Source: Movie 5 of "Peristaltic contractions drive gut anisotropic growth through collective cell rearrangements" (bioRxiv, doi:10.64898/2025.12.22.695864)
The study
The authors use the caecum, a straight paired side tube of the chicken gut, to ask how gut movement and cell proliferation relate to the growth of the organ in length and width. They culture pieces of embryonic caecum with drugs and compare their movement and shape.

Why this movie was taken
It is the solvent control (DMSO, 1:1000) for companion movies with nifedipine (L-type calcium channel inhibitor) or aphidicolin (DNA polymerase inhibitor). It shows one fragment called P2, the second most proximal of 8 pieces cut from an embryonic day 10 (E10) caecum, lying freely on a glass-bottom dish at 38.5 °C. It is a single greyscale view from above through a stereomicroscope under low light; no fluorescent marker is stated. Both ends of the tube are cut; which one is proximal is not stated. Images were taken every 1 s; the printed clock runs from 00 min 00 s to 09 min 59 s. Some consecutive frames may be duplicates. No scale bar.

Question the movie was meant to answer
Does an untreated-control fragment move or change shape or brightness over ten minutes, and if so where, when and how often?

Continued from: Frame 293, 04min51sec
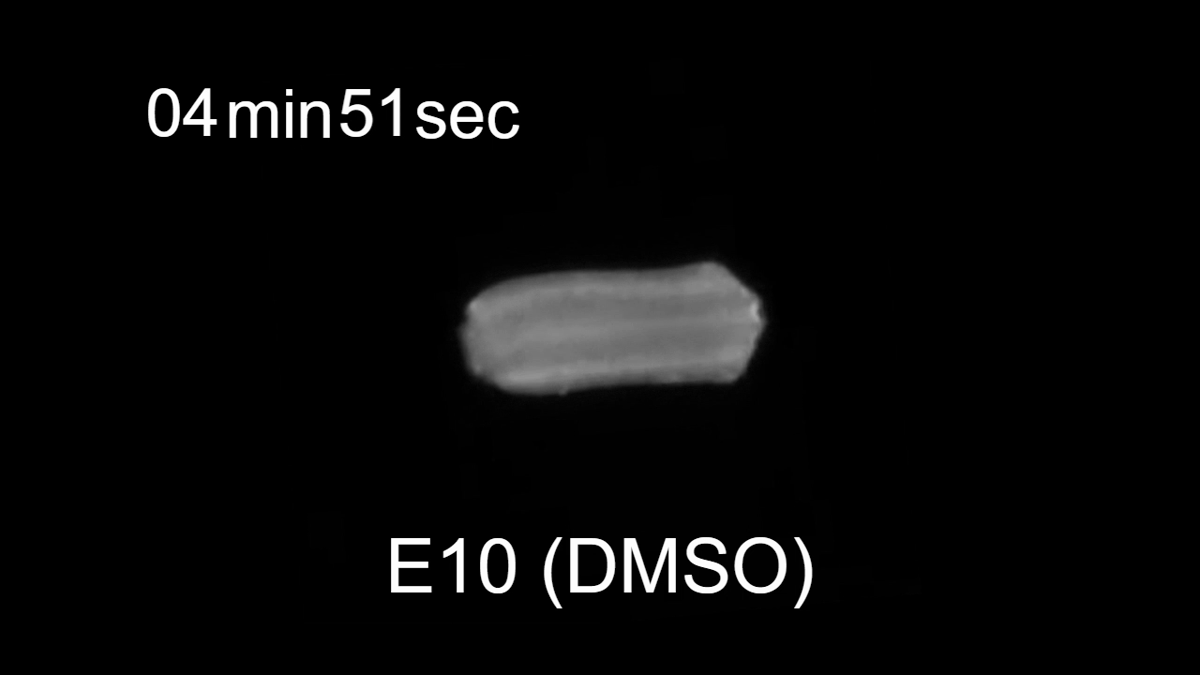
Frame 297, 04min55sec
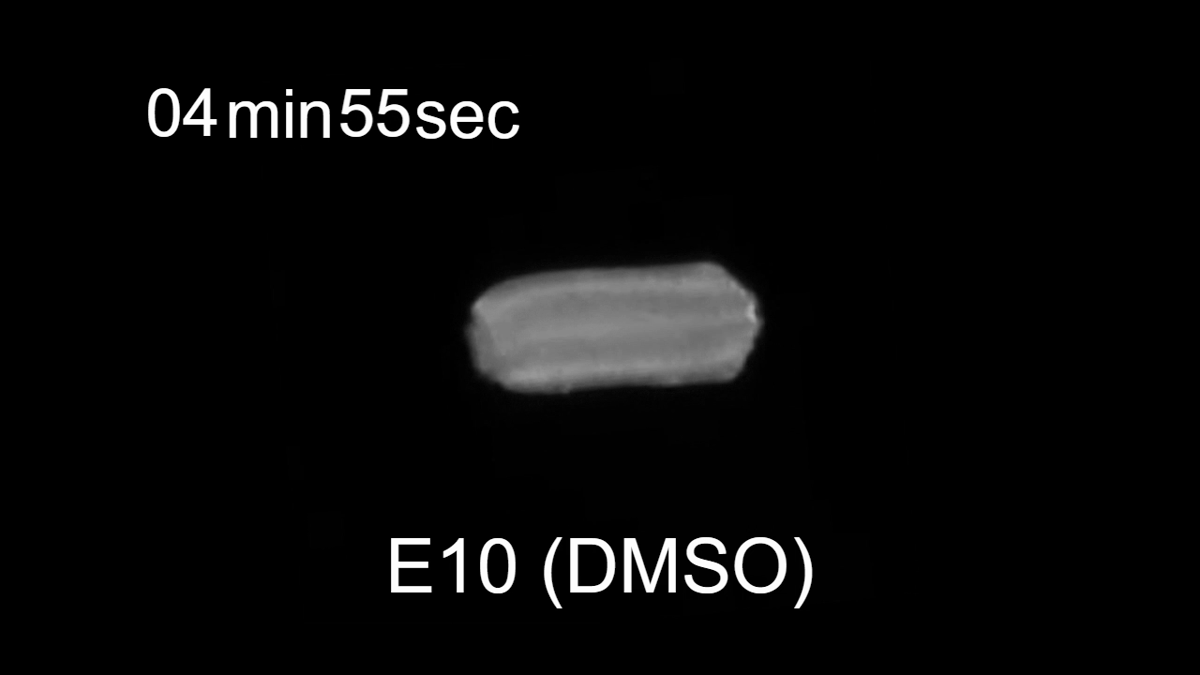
The third ring reaches the ragged tip and fades, and the fragment has begun to recoil. At 4:53 the middle is already widening while the shoulders and tip of the ragged end are still drawn in by more than a tenth; by 4:55 they too are filling out, and the lengthwise bands regain contrast through the middle and toward the tip. The ring therefore runs to the cut and does not stop short of it. From onset to fading the wave lasts roughly 10-12 s, like the earlier ones, so conduction seems similar in either direction.

The tube shortens by 3-4%. The rounder end, where the wave began, draws in first, and the ragged tip follows by 4:55. This order fits circular muscle relaxing in the sequence it fired, with the stretched wall probably recoiling behind it. An inner edge now stands out at the rounder end, perhaps the severed wall folding or its mouth reopening as tension falls. No further ring has started.

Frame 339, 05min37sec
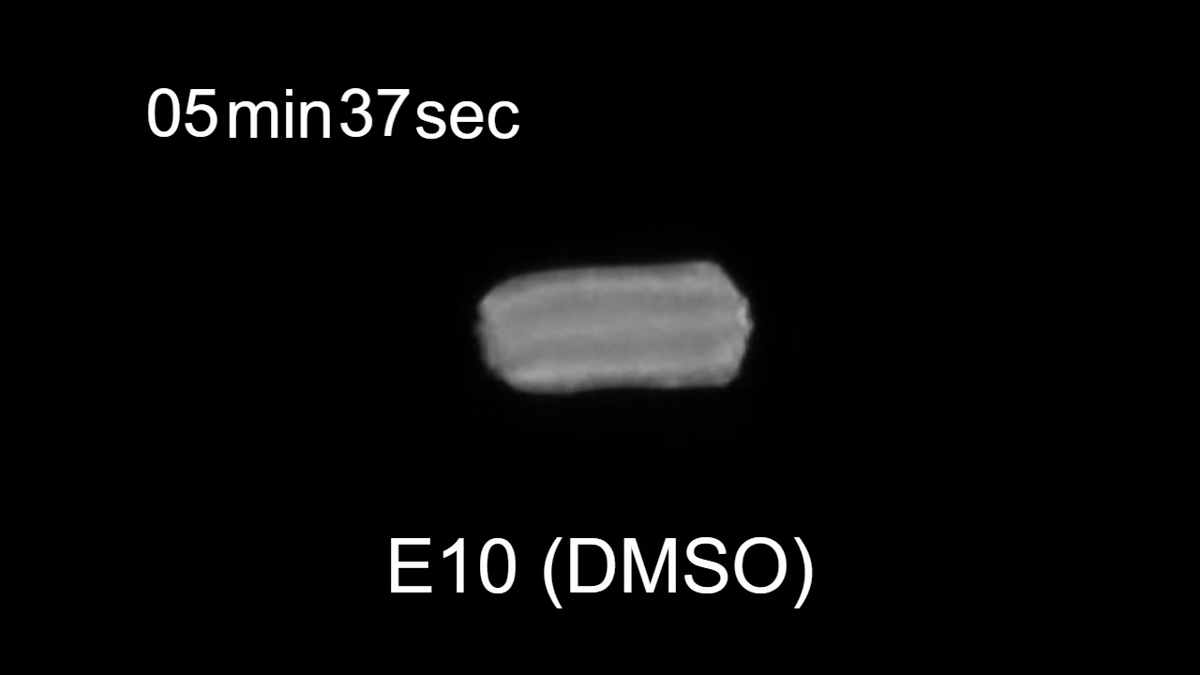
The fragment recoils from the third wave and then settles into rest, with no fourth ring. It shortens by 6-7%, a little over half of that by 5:03, and then more slowly to 5:37. Both cut ends draw in and the middle widens by a few percent. Most of the length gained in the third wave is now recovered. Girth returning as length falls fits a wall of nearly constant volume springing back once circular muscle lets go.

This fast-then-slow return has now followed waves in both directions, so it probably reflects the wall's viscoelasticity and fading muscle tone more than the route of excitation. The lengthwise bands sharpen by 5:03, and the inner edge at the rounder end becomes fainter, so that edge was probably a transient fold or shift of the severed wall.

The pause is unremarkable so far: about 55 s have passed since the third wave began, less than the shortest interval seen, 85 s.

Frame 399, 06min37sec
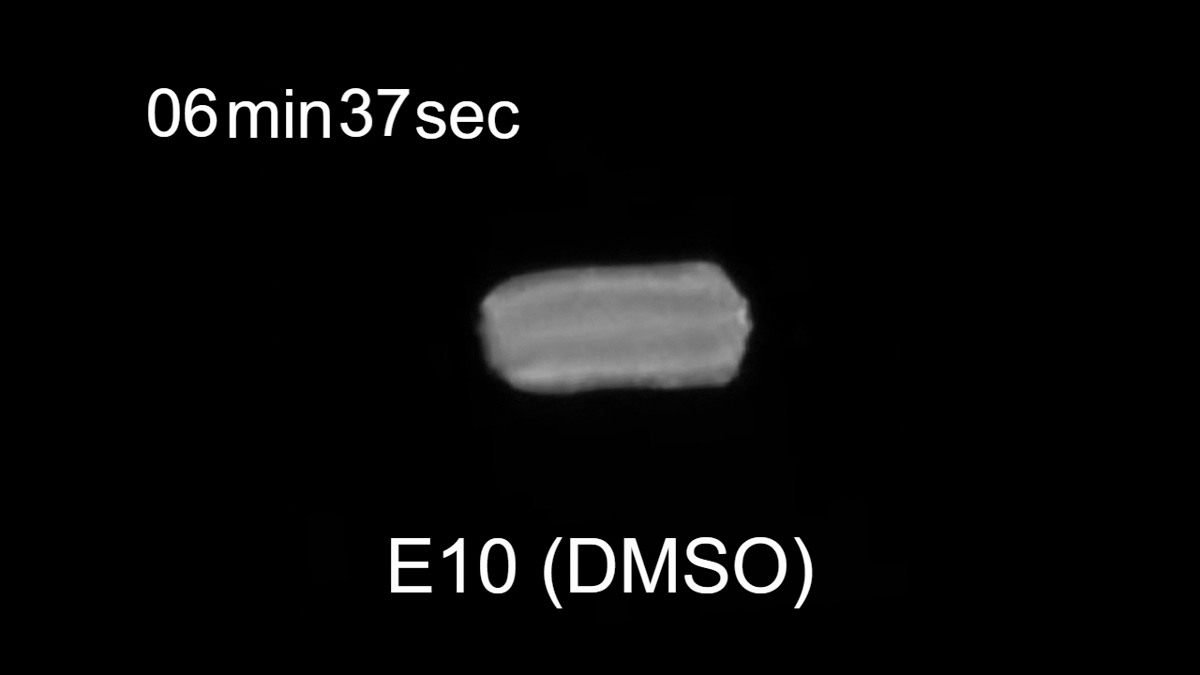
The fragment rests for this whole minute, and a fourth ring may be just starting as it ends. The sides hold their contour and the lengthwise bands stay continuous, while the rounder cut end draws in by about 1% of the tube's length at most. That could be the last slow recoil of the stretched wall or slight settling of a free piece. A full wave is unlikely to have been missed, since each earlier one left the tube several percent longer for tens of seconds, but a weak local twitch could have been. At 6:37 the tissue just inside the ragged tip is 2-3% dimmer and its shoulders a little narrower, which may be the first squeeze there but is close to the limit of detection.

About 115 s have now passed since the third wave began, longer than the 85 s interval before it but still shorter than the roughly 165 s before that. The short interval was therefore not the start of a steady faster rhythm. Circular muscle has probably long been able to fire again, so the wait more likely reflects irregular initiation, with no group of coupled cells reaching threshold until now, though membrane voltage and calcium are not imaged.

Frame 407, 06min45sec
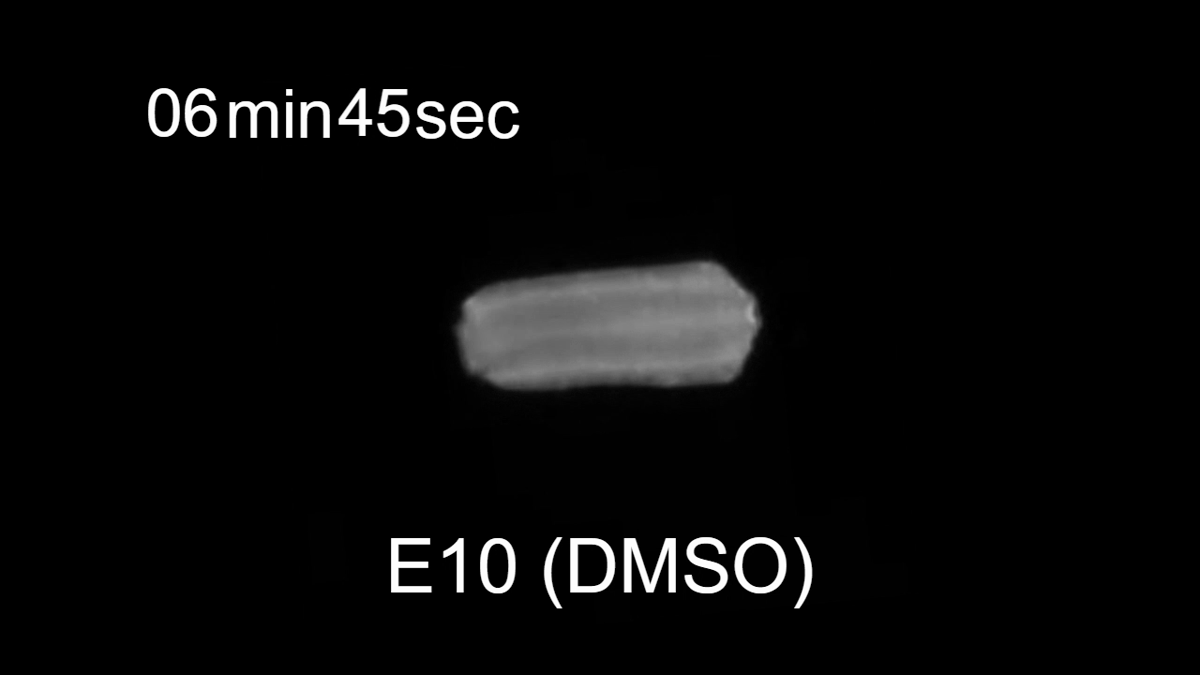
A fourth contraction ring now sweeps the fragment from the ragged tip toward the rounder cut end, the second ring's direction and the reverse of the third's. By 6:39 the wall near the ragged tip has dimmed and begun to narrow. By 6:43 both sides dip around the middle with a brighter zone ahead, and by 6:45 the sides taper toward the rounder end while the tissue behind has widened and its bands have returned.

The tube lengthens by about 11%. The ragged tip moves out first and the rounder end mostly after 6:41, as expected if circular muscle displaces wall along the axis as the squeeze travels. Most of the tube is crossed in 6-8 s, so conduction is again similar.

This wave starts about 115 s after the third, between the earlier intervals of roughly 165 and 85 s. Initiation at the ragged tip has now recurred, so both ends probably contain muscle cells able to reach threshold, with the lead switching between them.

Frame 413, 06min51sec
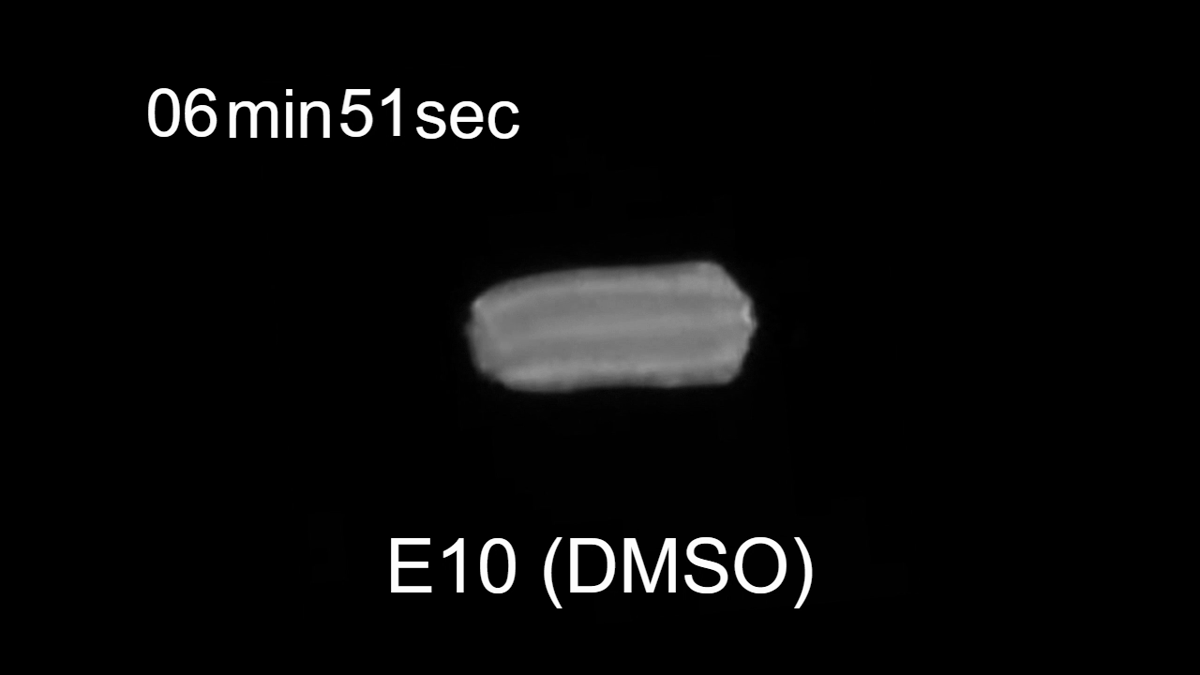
The fourth ring finishes at the rounder cut end and the fragment begins to recoil. At 6:47 the tube has barely shortened, although the lengthwise bands are already returning near that end. By 6:49 they reach almost to the cut, and by 6:51 the tube is about 5% shorter, nearly half the length the wave added. The squeeze therefore fades before most of the recoil, as circular muscle letting go of a stretched wall would give.

The rounder end, last to be reached, accounts for most of this shortening, and the ragged tip draws in only slightly. One shoulder of the rounder end still slopes, even more gradually than at 6:45, so muscle there may keep some tension while the rest relaxes.

The inner edge seen there after the third wave reappears, now after a ring arriving from the opposite direction. It is probably a repeatable fold or reopening of the severed wall as tension falls, whichever end fires first. No fifth ring has started.

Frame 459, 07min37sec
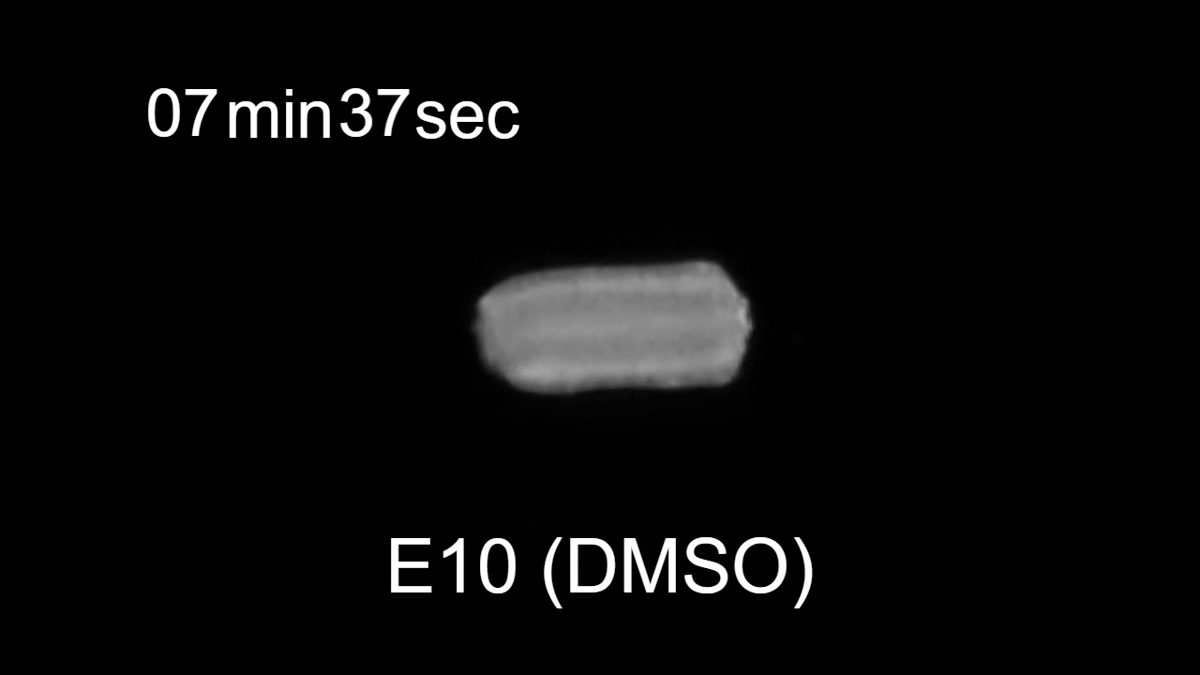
The fragment finishes its recoil from the fourth wave and rests, and in the last moment of this interval a fifth contraction probably starts at the rounder cut end. The tube shortens by about another 5%, half of it by 6:59 and the rest ever more slowly, so the fast-then-slow return has now followed all four waves. The rounder cut end, reached last, draws in more than the ragged tip. Its sloping shoulder fills out as the wall there widens slightly, consistent with the last tension in its circular muscle fading, although passive recoil alone could do the same. The tube is still about 2% longer than at the start.

At 7:37 the shoulder of the rounder end narrows again by a few percent and the bands just inside it fade, as at the onset of the third wave. The change is small, but it lies where the fourth ring finished.

The inner edge at the rounder end softens but remains faintly visible well into rest. It may therefore be a lasting fold or lip of the severed wall that relaxation makes easier to see, and not only a transient one as suggested earlier.

If a ring follows, it will have started about 60 s after the fourth wave, sooner than the shortest interval seen so far, 85 s.

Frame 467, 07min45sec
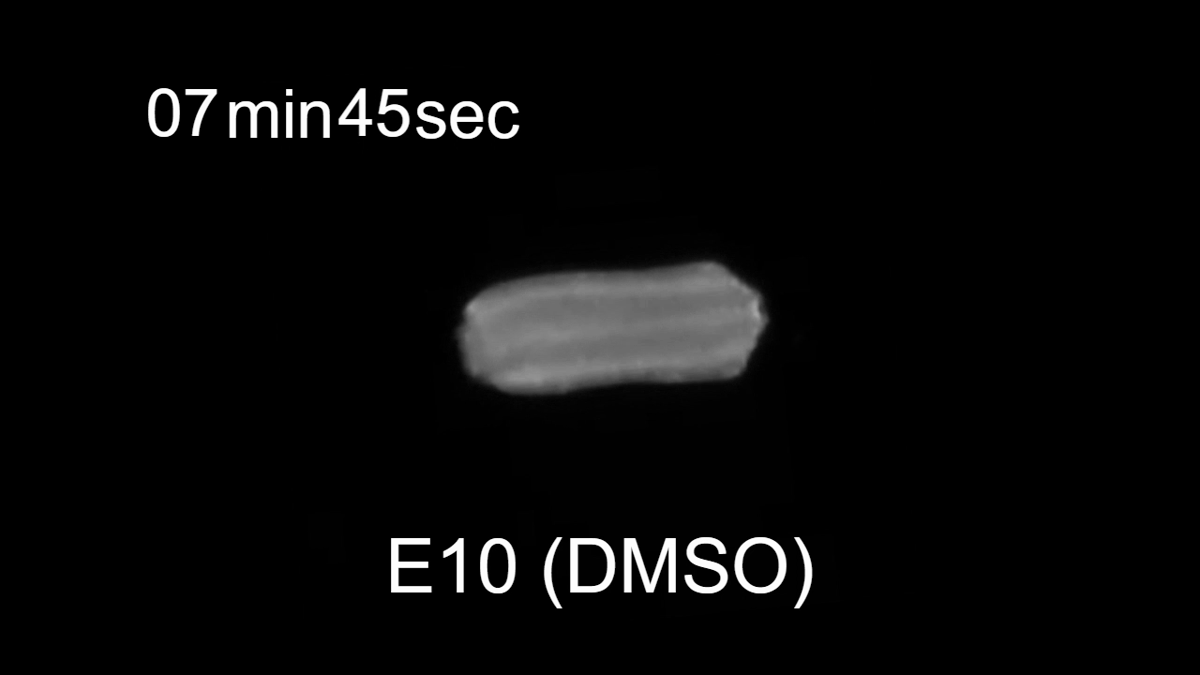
A fifth contraction ring now runs from the rounder cut end toward the ragged tip, confirming that the faint change at 7:37 was its onset. It began only about 60 s after the fourth, the shortest interval so far. By 7:39 the wall at the rounder end is a tenth narrower and clearly dimmed. By 7:43 the sides dip past the middle with a brighter zone ahead, and by 7:45 they taper into the ragged tip while the starting end has widened again. The tube is 11-12% longer than just before; the rounder end moves out first and the ragged tip mostly after 7:43, as a travelling circular squeeze would give. Conduction is again similar.

Circular muscle can therefore fire again within 60 s, so recovery alone does not explain the longer pauses of 85 to 165 s. All five waves alternate in direction, each starting where the previous one ended. That could be chance, at about one in sixteen if each wave were equally likely to start at either end. Alternatively, the end last squeezed and stretched may be more excitable, although the same muscle would also be the last to recover.

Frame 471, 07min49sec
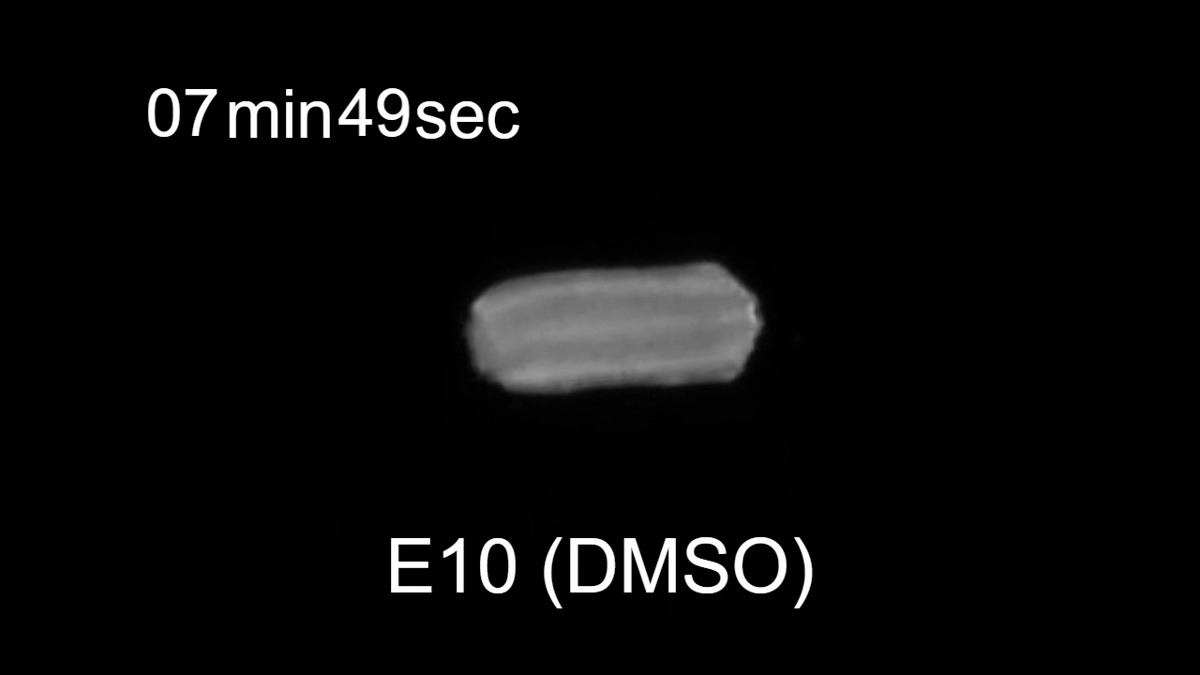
The fifth contraction ring runs into the ragged tip and fades, and the fragment starts to recoil. At 7:47 the middle is already widening while the shoulders and tip of the ragged end are still drawn in by more than a tenth; by 7:49 they are filling out, and the lengthwise bands regain contrast toward that tip. From onset to fading the wave lasts about 10-12 s, so conduction remains consistent even after the shortest pause.

The tube shortens by 4-5%. The rounder end, where the wave began, is already drawing in at 7:47 while the ragged tip stays out, and the tip follows by 7:49. This repeats the third wave's order and fits circular muscle relaxing in the sequence it fired.

The squeeze is a little shallower in the quarter of the tube before the ragged tip, about 7% against about 10% near the middle, perhaps because the tube is stiffer or its muscle weaker there. The ring nevertheless reaches the cut, and this end can start waves itself. No sixth ring has started.

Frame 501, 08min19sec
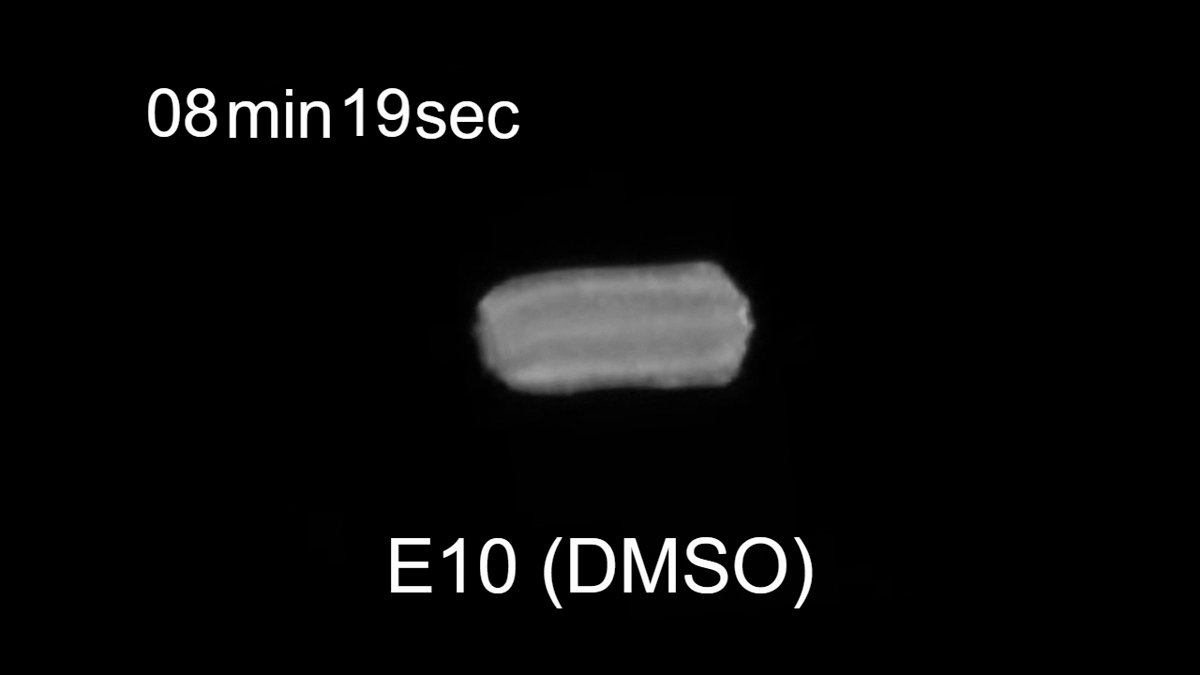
The fragment recoils from the fifth wave and settles into rest, with no sixth ring. It shortens by about 6%, more than half of that by 7:55, and then more slowly to 8:19. Both cut ends draw in by similar amounts, while the wall at the ragged end widens by several percent. Girth therefore returns last where the ring passed last, as expected if the circular muscle there was still losing tension at 7:49.

The fast-then-slow return has now followed all five waves, including the one after the shortest pause, so the wall's viscoelastic recovery seems little affected by recent contraction. About half of the added length goes within 6-10 s of the peak and three quarters within about 25 s each time. The inner edge at the rounder end is again faintly visible at rest, supporting a lasting fold or lip of severed wall.

Only about 40 s have passed since the fifth wave began, so this quiet is still shorter than any interval seen.

